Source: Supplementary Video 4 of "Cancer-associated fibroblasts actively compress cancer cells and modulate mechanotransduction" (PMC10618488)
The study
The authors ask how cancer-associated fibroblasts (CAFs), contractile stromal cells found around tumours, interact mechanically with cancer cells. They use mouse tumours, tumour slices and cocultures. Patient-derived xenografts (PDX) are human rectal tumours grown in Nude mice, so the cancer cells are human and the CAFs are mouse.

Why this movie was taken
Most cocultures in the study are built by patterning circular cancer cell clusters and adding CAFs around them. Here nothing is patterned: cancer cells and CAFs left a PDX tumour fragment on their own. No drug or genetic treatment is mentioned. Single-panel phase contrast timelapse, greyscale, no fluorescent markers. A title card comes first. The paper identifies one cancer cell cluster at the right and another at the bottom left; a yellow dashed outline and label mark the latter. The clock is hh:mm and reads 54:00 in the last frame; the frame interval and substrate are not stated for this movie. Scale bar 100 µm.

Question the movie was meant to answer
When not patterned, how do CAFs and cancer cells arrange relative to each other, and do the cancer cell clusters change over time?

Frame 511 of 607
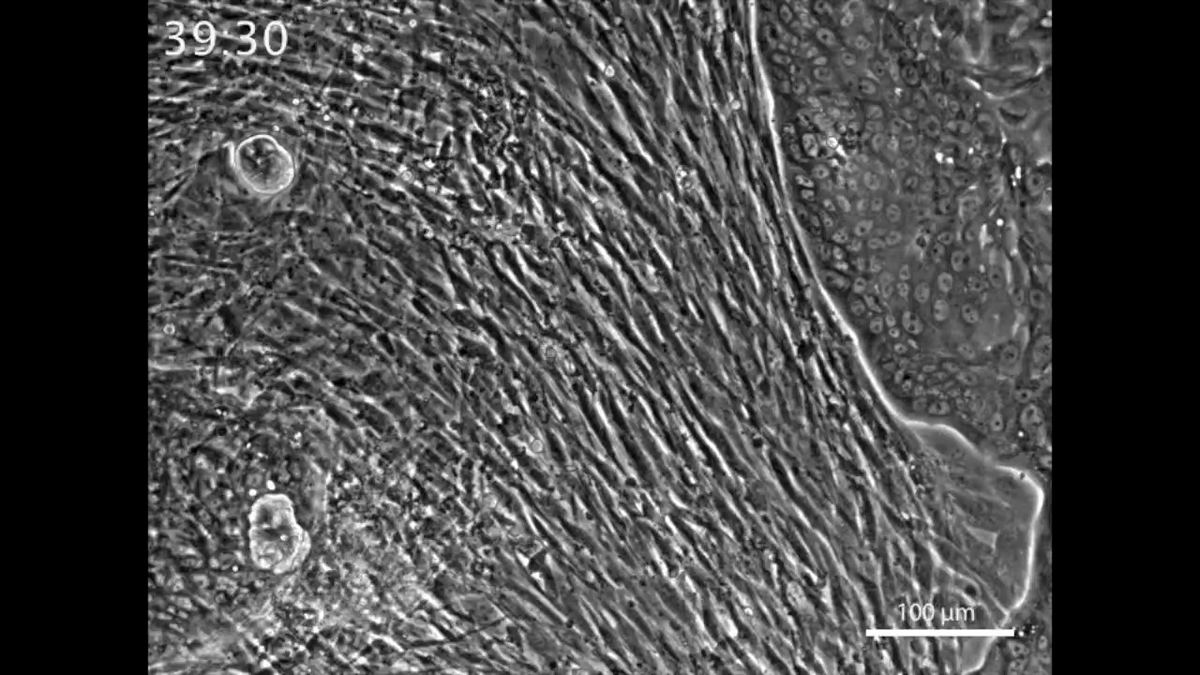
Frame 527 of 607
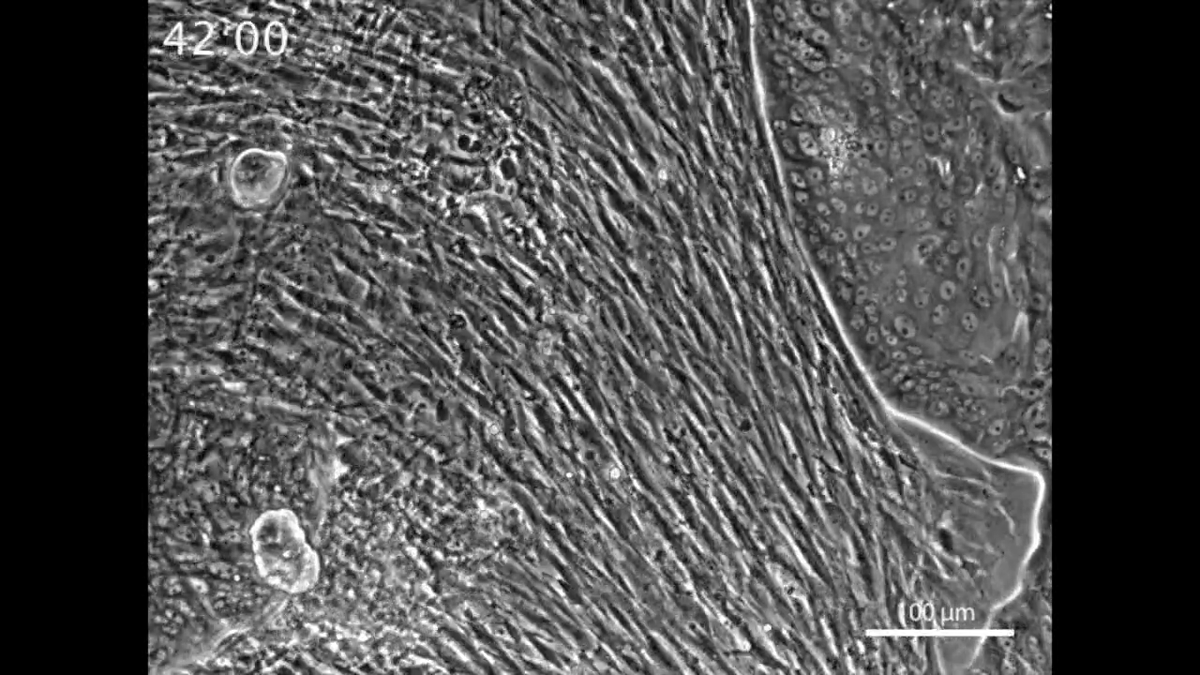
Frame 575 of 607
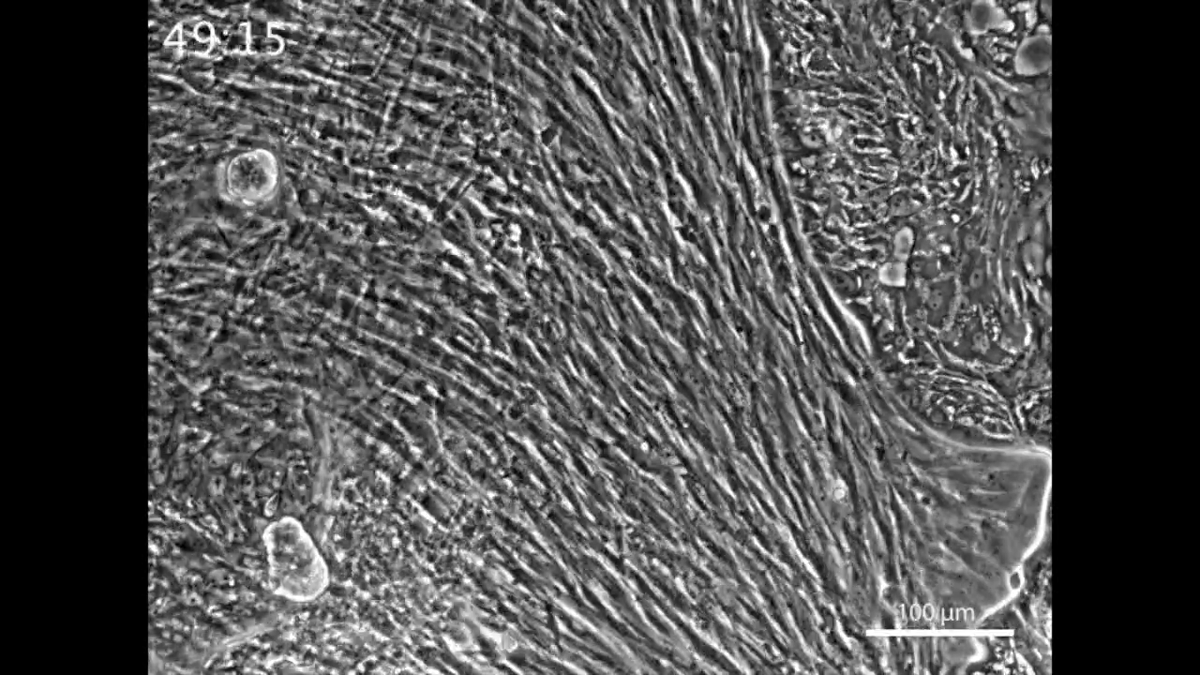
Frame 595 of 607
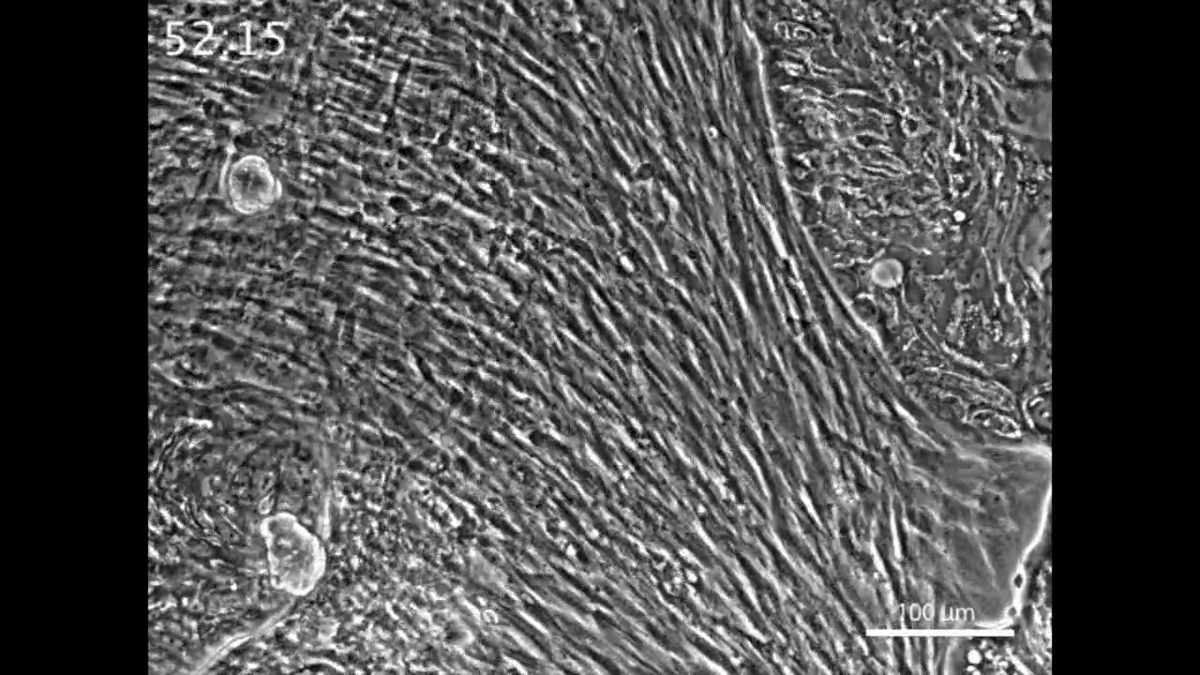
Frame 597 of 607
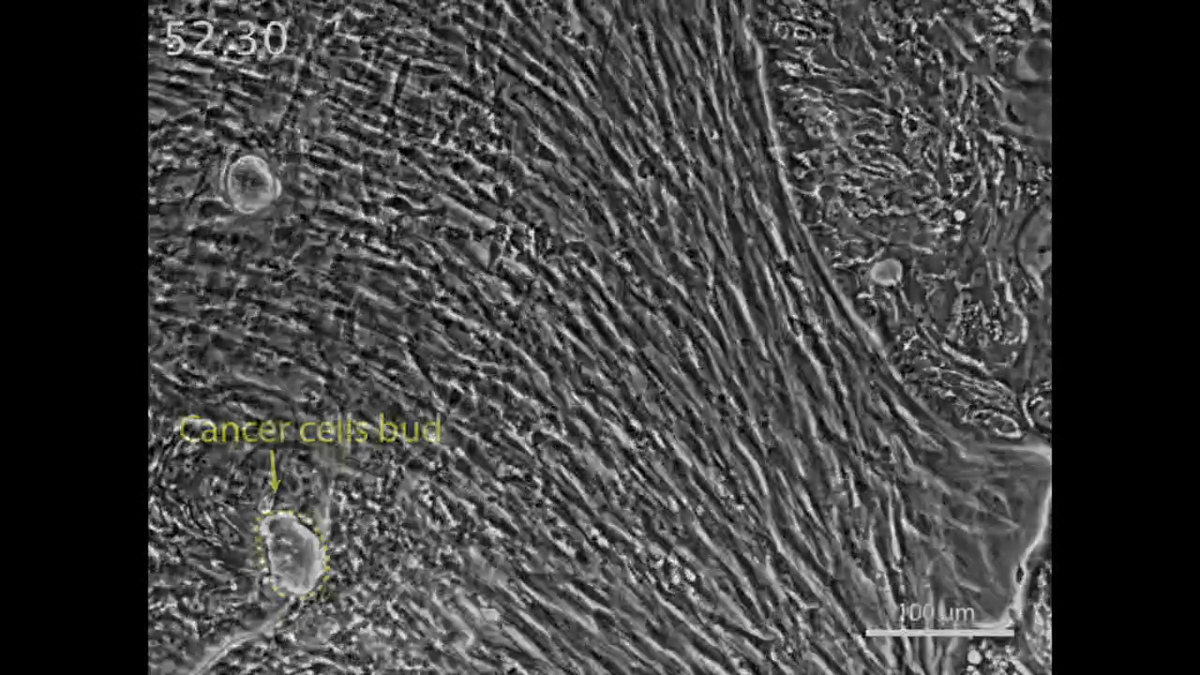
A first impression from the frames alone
Late concentric arcs centre on the flat cells beside the bud, with the bud at their rim. In the late close-ups, clearest from about 51:15, elongated cells and streaks curve around a patch of flat cells with round nuclei, up and away from the stroma. The bud lies at the lower, stroma-facing edge of this whorl. A ring squeezing the bud would be expected to centre on it. Inference: the encircling structure may still enclose the original cluster, while the bud formed where that cluster met the stroma, perhaps by folding at the rim. The whorl could also be a rotating or nematic-defect structure that arose after budding.

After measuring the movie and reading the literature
Cell arcs circle beside the tumour bud
In one tumour-cell cluster, elongated cells late in the movie curve around a flat patch about 45 µm from the raised cancer bud rather than around the bud, most simply because the fibroblasts closed off-centre over a cancer sheet and left part of it flat and covered.

Two things limit this result. No marker in this movie says which cells are cancer and which are fibroblast, and the arcs did not last in the one other movie where they could be tested. They rest on one cluster.

In that cluster the observation holds. With the bud masked, the point around which local texture is most tangential lies up and left of the bud, about 46 µm from its centre. This is true in 7 of 7 scored frames from 547 to 595, with scores of 0.63 to 0.75 against about zero centred on the bud and 0.41 to 0.58 at most in the comparison area. Masks do not move it. Order around the bud falls to near zero by frame 485, earlier than the reader thought, while order around the patch rises from there. Smaller annuli and earlier frames are less clean, and at frame 485 other places scored higher.

"Whorl" is too strong. The winding number was never +1, and the left side is cut off. It does not turn consistently.

The other movies supply a plain reading. In Video 3, where cancer cells carry GFP, the bright bud sits off the centre of a larger cancer sheet, about twice as near one edge as the other. Video 2 shows cancer cells under fibroblasts beside an offset opening. Video 5 and the Video 11 control also show an offset ring. In 4 of 4 other movies, then, the ring closes unevenly and leaves cancer cells outside it. That the same happened here, with arcs following the covered sheet, is inference. Folding at the rim is not shown: the outline retracted from above, right and below, and the bud then moved rightward.

The source paper contains most of this without comment. Supplementary Fig. 5a draws the off-centre ring within the cancer outline, the text says fibroblasts slide over cancer cells, and the theory note concedes that radial symmetry is not accurate for Fig. 1d. Supplementary Fig. 5d shows this movie with only the edge and the bud outlined. What remains new is alignment centred beside the bud. Elongated cell sheets also form defects and layers without any cancer cluster, which stays a rival.

Human and mouse markers with actin staining in 3D would decide whether the arcs are fibroblasts above the sheet or cancer cells within it.

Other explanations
1. The arcs are cancer cells only, bent within the sheet (15%). For: round nuclei inside, no marker. Against: the outer arcs look elongated like nearby CAFs; this is by eye.
2. A fibroblast nematic defect that arose after budding, unrelated to the cluster (10%). For: winding +1/2 at some radii, streaks crossing nearby; stationary +1/2 defects seed bilayers in myoblasts (PMC10019763); no repeat in Video 3. Against: it coincides with the former cancer sheet and its border bands.
3. A rotating whorl (under 5%). Against: no consistent turning, though the last window shows a slight one.
4. Bud halo, focus or mask artefact (under 5%). Against: the peak survives larger masks and lasts for hours. For: small-annulus scores are less clean.
5. A tight actin ring still surrounds the bud: not excluded, compatible with the best explanation, untestable here.

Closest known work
PMC10618488 (source, opened) is nearest: covered flat cancer cells and off-centre buds are in its figures, modelled as symmetric. Left as new: tangential alignment centred beside the bud, in one cluster.
PMC10019763 (opened, passages): myoblast sheets form criss-cross bilayers at stationary +1/2 defects; alignment-linked layering, but one cell type and no cancer cluster.
PMC10372565 (opened, passages): fibroblasts on ridges that impose +1 and -1 defects; order imposed by the substrate.
PMC13768340 (search listing only, not opened): epithelial stratification by nucleation and growth.

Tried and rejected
Wide-field centre-of-curvature fits: dominated by distant stroma, often at the search limit. Rotation: no consistent turning. Closed +1 defect: not found. Repeat in Video 3: at 90-160 px the sheet centre scored 0.47 at frame 190, above bud (0.34) and elsewhere (0.25), but 0.18-0.30 later, below elsewhere (0.40-0.56); at 60-110 px the bud scored higher than the sheet centre in 6 of 6 frames. Automatic ring segmentation in Videos 2 and 5 failed: Video 5 returned offsets of 0.01-0.03 R because dashed and solid outlines were merged, and Video 2 found no ring. Hand-traced outlines from one frame each replaced it and are approximate.

